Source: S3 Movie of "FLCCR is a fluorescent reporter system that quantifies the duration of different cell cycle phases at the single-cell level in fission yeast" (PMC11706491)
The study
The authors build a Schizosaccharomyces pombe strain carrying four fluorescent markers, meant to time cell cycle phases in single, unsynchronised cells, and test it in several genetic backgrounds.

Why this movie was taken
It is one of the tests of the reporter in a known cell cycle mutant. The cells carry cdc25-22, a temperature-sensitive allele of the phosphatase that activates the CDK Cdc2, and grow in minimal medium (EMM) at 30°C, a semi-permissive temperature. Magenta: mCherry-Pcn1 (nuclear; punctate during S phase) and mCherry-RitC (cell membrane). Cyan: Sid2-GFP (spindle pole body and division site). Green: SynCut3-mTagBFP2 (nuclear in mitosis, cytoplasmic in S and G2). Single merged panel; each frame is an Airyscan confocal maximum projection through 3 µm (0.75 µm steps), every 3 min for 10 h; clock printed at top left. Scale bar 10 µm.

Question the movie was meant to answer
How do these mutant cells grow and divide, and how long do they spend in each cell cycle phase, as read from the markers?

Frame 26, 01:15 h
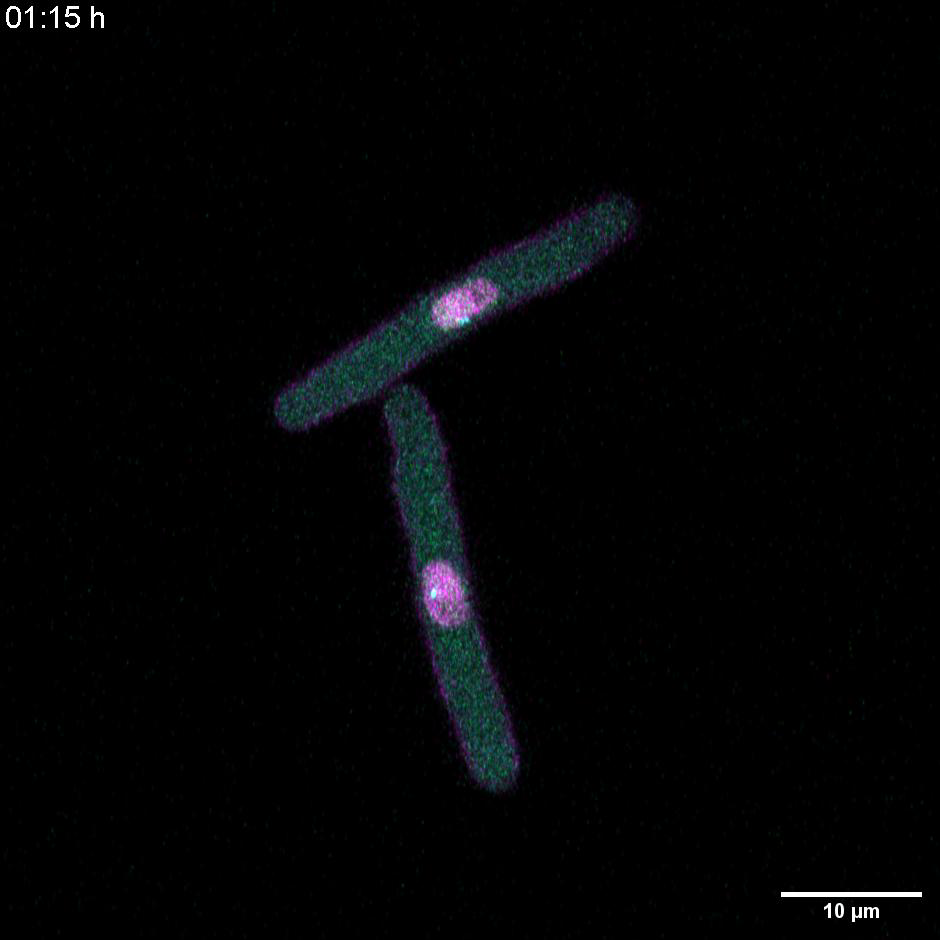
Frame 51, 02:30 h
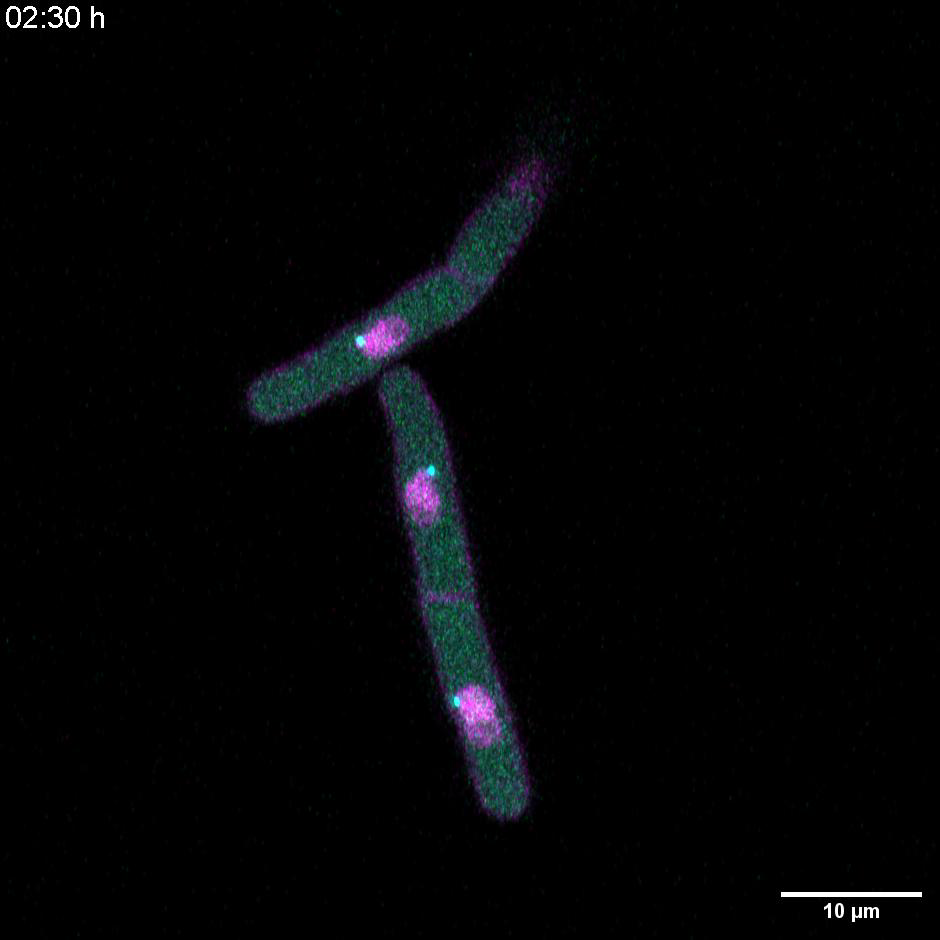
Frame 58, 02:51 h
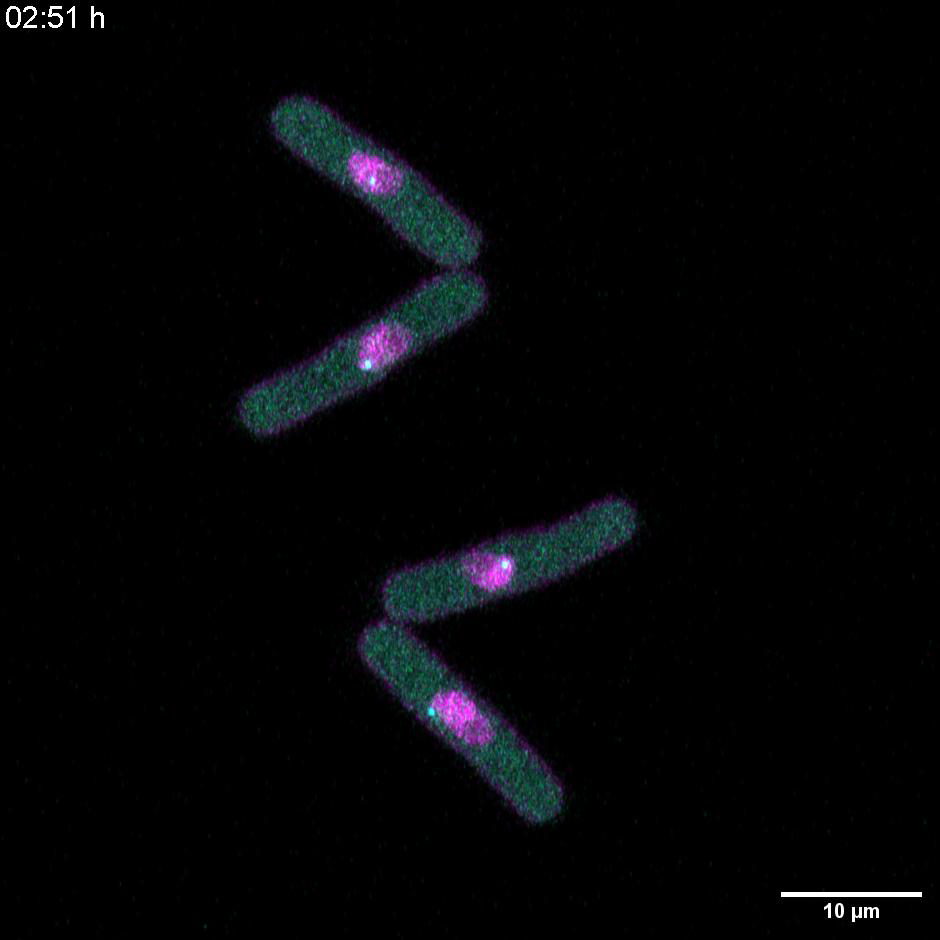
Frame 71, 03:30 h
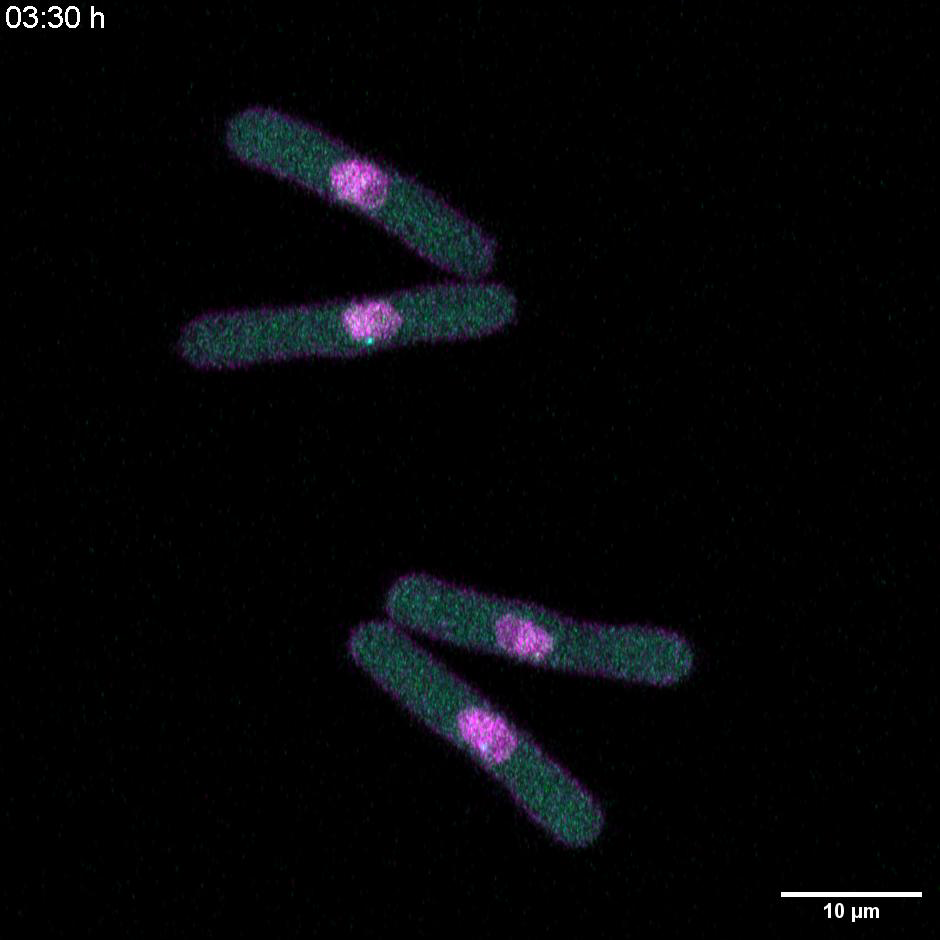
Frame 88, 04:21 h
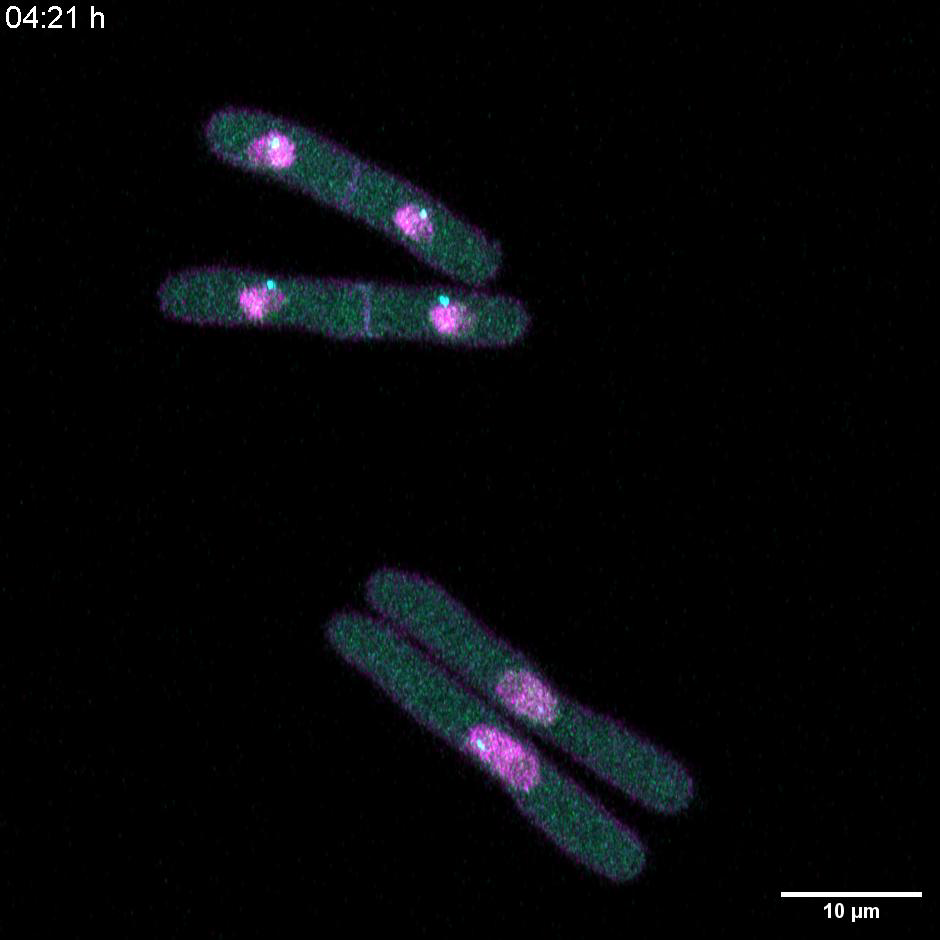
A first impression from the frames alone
Off-centre short spindles divide one nucleus into unequal nuclei although the septum is nearly central. Seen: early in anaphase much of the nucleus lies beyond one pole, and the resulting nuclei differ about 1.7-fold in projected area (02:00, 04:54, 09:03); the difference lasts after septation. In one case the mother's unequal partition is followed by another in its daughter. A still longer neighbour divided nearly equally (10:00). Established: in closed mitosis the spindle lies inside an intact envelope and normally places both poles at opposite ends. Inference: in an elongated G2 nucleus the duplicated pole bodies sit on one side and the short spindle may fail to reach both ends before anaphase, so envelope and nucleoplasm are split by spindle position rather than by geometry. A large nucleolus on one side, or chromosome mis-segregation, is an alternative.

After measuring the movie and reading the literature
Some long yeast cells split nuclei unequally
In three of nine measurable divisions of long fission yeast cells with a weakened cell cycle activator, the nucleus split into two of clearly different size although the cell was cut near its middle; why is not settled.

Two mechanism tests went against a simple cause. The position of the early spindle did not significantly predict the final split over seven divisions (r=0.35, p=0.45). The Pcn1-dim, possibly nucleolar, side of the mother nucleus became the larger daughter in only 5 of 9. DNA content and true volume cannot be tested from this projection.

What is seen is solid but small. Fission yeast divides its nucleus inside an intact envelope, and sisters are normally alike. In 3 of 9 measurable divisions of this cdc25-22 movie they are not: the lower founder, one of its daughters, and a 34-um cell give area ratios of 1.40-1.95 in late anaphase and total Pcn1 ratios of 1.6-2.3 (pictures). The other six gave about 1.0-1.26. In the one pair followed, the difference mostly stayed at 1.3-1.7 until the next mitosis, with single frames as low as 1.18. The septum was central in the founder and moderately off-centre in the other two, where the larger nucleus lay in the shorter half. Wild-type, rep2-delta and sty1-delta movies have medians of 1.06-1.09 and no case that I accept, although their raw outliers had to be dismissed by eye and two rep2-delta events stay uncertain.

The reader's proposal fits the daughter, where 2.4-3 um of nucleus lies beyond one pole. It fits the founder in one frame but not the next. In the 34-um cell the overhang was on the small daughter's side, and cells with equally displaced early spindles divided evenly. Off-centre short spindles occur in several of these nuclei and are usually corrected. All three unequal cases share a dim side that became the larger daughter, but this was noticed afterwards, fails in other cells, and is only a weak hint in wild type (16 of 29).

Unequal chromosomes remain possible. Both founder daughters entered mitosis again, which argues against chromosome loss there, but one was lost from focus before its anaphase could be followed.

The source paper measures phases and cell size, and in the parts examined does not report unequal nuclei. The phenomenon is known: rare asymmetric nuclear division in wild type (PMC6899009), and unequal division in 23% of mitoses with enlarged nuclei (PMC12714134). What is left is a higher apparent frequency in elongated cdc25-22 cells, from three cases, two of them related, with no established cause.

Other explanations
1. Reader's mechanism, spindle offset at onset (about 20% as main cause). FOR: daughter, where the spindle-midpoint plane predicts 2.0 at f96, 1.5-1.6 at f97-98 and the result is 1.4-1.64; founder at f36 only. AGAINST: founder f37 predicted 1.07; the 34-um cell was offset the other way (0.8) yet split about 1.75; f148 and f160 cells had offsets of 1.8-2.5 yet divided almost equally; the left cell (0.6) divided almost equally. Over 7 divisions r=0.35, p=0.45; Spearman 0.31, p=0.50; later spindles r=0.46, p=0.30 (frames hand-picked, and the left cell's small final ratio had an assumed sign). n=7 cannot exclude a moderate effect.
2. Nucleolar end inherited by one daughter (about 15%). FOR: 3 of 3 unequal divisions had the larger daughter on the dim side, noticed afterwards and in related cells. AGAINST: 5 of 9 overall, 4 of 7 with ratio >1.1; in the 34-um cell at f171-172 both poles lay in the dim half, not the bright half. Wild type: 16 of 29, rho -0.34, p=0.075, a weak hint only. S2 gave no output.
3. Chromosome mis-segregation (about 15%). FOR: Pcn1-bright regions are also unequal (daughter f102-103, 4.1-4.3 vs 7.3-7.9 um2); no DNA marker. AGAINST, founder only: both of its daughters entered mitosis again (f94-98 and f109). Anaphase was followed in focus only for the larger-nucleus daughter; the other was lost at f110. No test for the other two cases.
4. Focus or projection for all three (about 5%). AGAINST: equal cytoplasm, several frames. A clipped stack usually hides a difference but could also distort one.

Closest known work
Nearest: PMC12714134 (opened; Biol Open 2025). S. pombe nuclei enlarged by NES-GFP overexpression divide unequally, giving large and small daughter nuclei in 23% of mitotic cells with delayed spindle elongation; eased when enlargement is suppressed (imp1-delta). Same: enlarged nucleus, unequal daughters, closed mitosis. Differs: raised N/C ratio, overexpression, intranuclear microtubule bundles; no cdc25-22 in the passages read.
PMC6899009 (opened in passages; J Cell Sci 2019): altered N/C ratios occur rarely in wild type, usually by asymmetric nuclear division (Fig 2E), then correct, generally within one cycle. Same: unequal nuclear division. Differs: wild type; no cdc25 passage found.
PMC9410708 (opened in passages): pom1-delta makes equal nuclei with off-centre septa, the converse.
PMC1993828 (opened in passages): vesicle model of nuclear division; SPB, chromosome and nucleolus effects left to add.
PMC2953530 and PMC8491657: abstracts only.
Left as new: 3 of 9 cases in elongated cdc25-22 cells without overexpression. No mechanism is left as shown.

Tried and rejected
Early spindle midpoint as predictor: not significant, 7 divisions. Pcn1-dim side as predictor: 5 of 9, no correlation, so my earlier preference for a nucleolar cause is withdrawn. Nuclear size alone: rejected. Automatic pairing mispaired neighbours; a check gave no output, a check none for S5, a check none for S2. Pole detection before separation picked up noise, so only frames with two clear poles were used; the two top cells and the f109 cell were left out of the offset test. Compartment areas of touching cells were discarded (the founder mask merged with its neighbour).

